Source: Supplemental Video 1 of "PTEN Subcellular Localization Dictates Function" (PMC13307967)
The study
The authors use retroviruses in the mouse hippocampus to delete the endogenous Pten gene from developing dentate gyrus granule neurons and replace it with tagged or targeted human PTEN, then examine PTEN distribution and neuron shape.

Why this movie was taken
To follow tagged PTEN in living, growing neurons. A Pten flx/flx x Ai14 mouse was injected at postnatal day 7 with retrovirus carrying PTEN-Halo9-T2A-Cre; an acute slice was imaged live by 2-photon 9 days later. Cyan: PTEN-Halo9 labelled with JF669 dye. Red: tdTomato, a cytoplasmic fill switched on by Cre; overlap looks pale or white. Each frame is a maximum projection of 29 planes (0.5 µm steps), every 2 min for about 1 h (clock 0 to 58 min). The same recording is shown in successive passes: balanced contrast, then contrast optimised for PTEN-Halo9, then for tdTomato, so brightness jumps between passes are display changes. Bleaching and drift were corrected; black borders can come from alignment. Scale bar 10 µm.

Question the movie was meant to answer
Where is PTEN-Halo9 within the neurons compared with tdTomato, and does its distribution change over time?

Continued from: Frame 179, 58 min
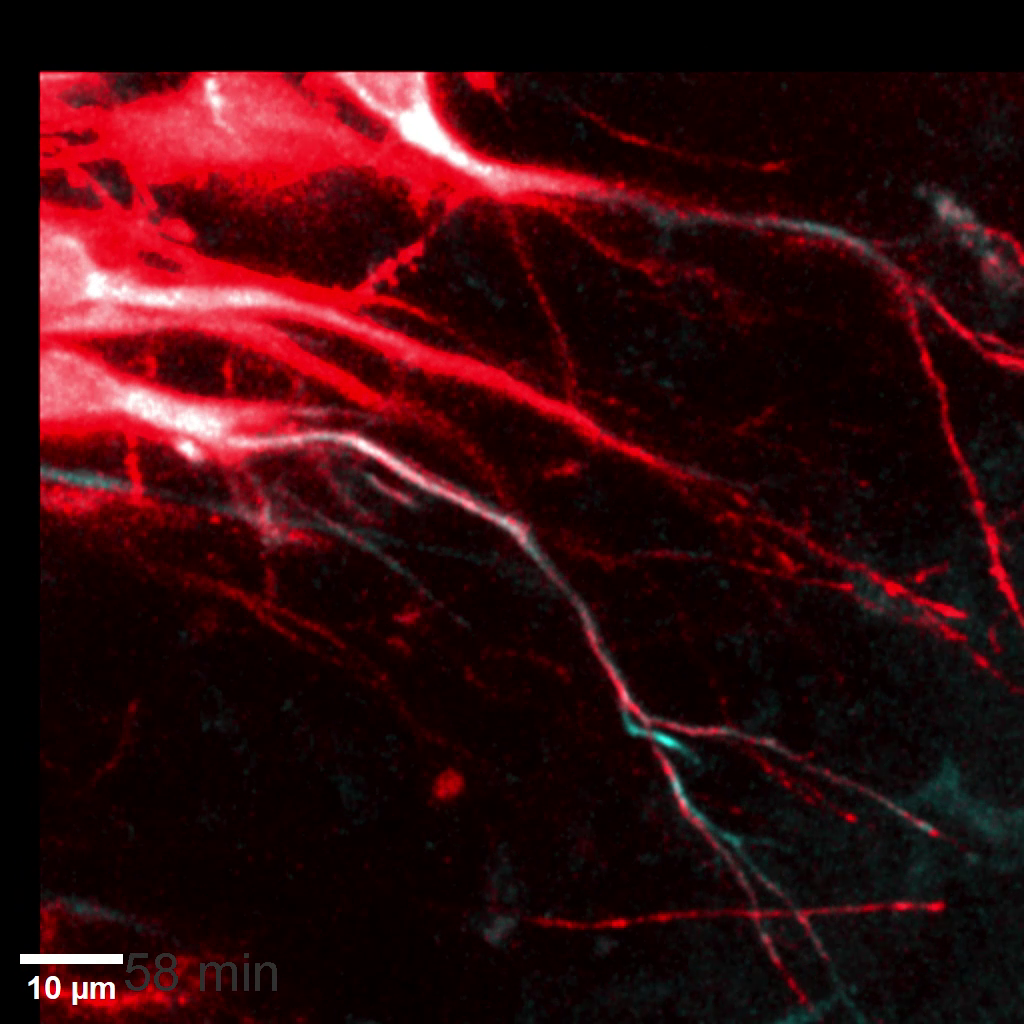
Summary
Young granule neurons keep stable dendritic trunks while fine protrusions, probably actin-driven, test for branches and contacts. PTEN-Halo9 replaces deleted Pten, and where it reaches membranes it can lower PIP3 and restrain growth; tdTomato shows the cytoplasmic space available to it. At 0 min, PTEN occupied perinuclear cytoplasm, dendrite bases and trunks, while tdTomato dominated presumed nuclei.

A stub on the paired trunk rose by 2-10 min with trunk-like PTEN, fanned out by 18 min and bridged toward the uppermost dendrite by 20-22 min, becoming PTEN-poor. A swelling then ran along this bridge at 34-42 min, near 1.3 µm/min, with faint PTEN. A growth-cone-like process from beneath that dendrite advanced at 34-52 min and thinned to a thread by 58 min. PTEN-rich caps and bulbs formed and dispersed over minutes, whereas the long dendrite's shaft stayed PTEN-rich. Somata and a thick dendrite left view, and the sample shifted abruptly at 28 min, so depth changes probably produced some apparent gains and losses.

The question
The movie answers partly. PTEN-Halo9 overlaps tdTomato in perinuclear cytoplasm and dendrites, is relatively low in presumed nuclei and faint in many exploratory tips. Differences between processes are larger than changes within them: the long dendrite holds several times more PTEN per tdTomato than the paired and lower trunks throughout, although both its markers brighten as it comes into view. The hanging process's tip and a segment beyond the branch point are also PTEN-rich. A far bead gained and lost PTEN together with tdTomato (0-32 min), as a varicosity would. PTEN's distribution changes locally within minutes as protrusions form, swell and withdraw; the overall pattern persists. Outward PTEN movement was seen with a cytoplasmic swelling, not as separate directed transport. Depth changes, projection overlap and display scaling prevent firm claims about membrane enrichment or slow redistribution.

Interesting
1. Growth-cone-like swellings carry cytoplasm with little PTEN (the bridge, 34-42 min and 50-58 min; the wedge leaving the hanging stalk, 32-40 min). In cultured hippocampal neurons, growth cones and similar waves are rich in PIP3, and local PIP3 suffices to form filopodia (PMC3737352), so low PTEN might permit such exploration. Confident in the movement, low confidence in the mechanism. Test with PIP3 and F-actin sensors, and ratio imaging against Halo-only and catalytically inactive PTEN.

2. PTEN per tdTomato differs strongly between processes: high in the long dendrite and its twig, low in the trunks, absent in some tdTomato-bright cells. Different expression per neuron is the simplest explanation; a second recording from this study also shows somata with PTEN and little tdTomato. The hanging process is the best candidate for a difference within one process, its tip PTEN-rich and its stalk trunk-like, though a neighbour could overlap. Test with sparse or multicolour labelling and photobleaching recovery.

3. A PTEN-rich, tdTomato-poor segment persists beside the branch point throughout, although it shortens. It could be a PTEN-retaining compartment or a neighbour's process with little tdTomato. Persistence is clear, origin uncertain. Test by tracing individual z-planes, then expansion microscopy with cell-specific membrane labels and cytoskeletal markers.

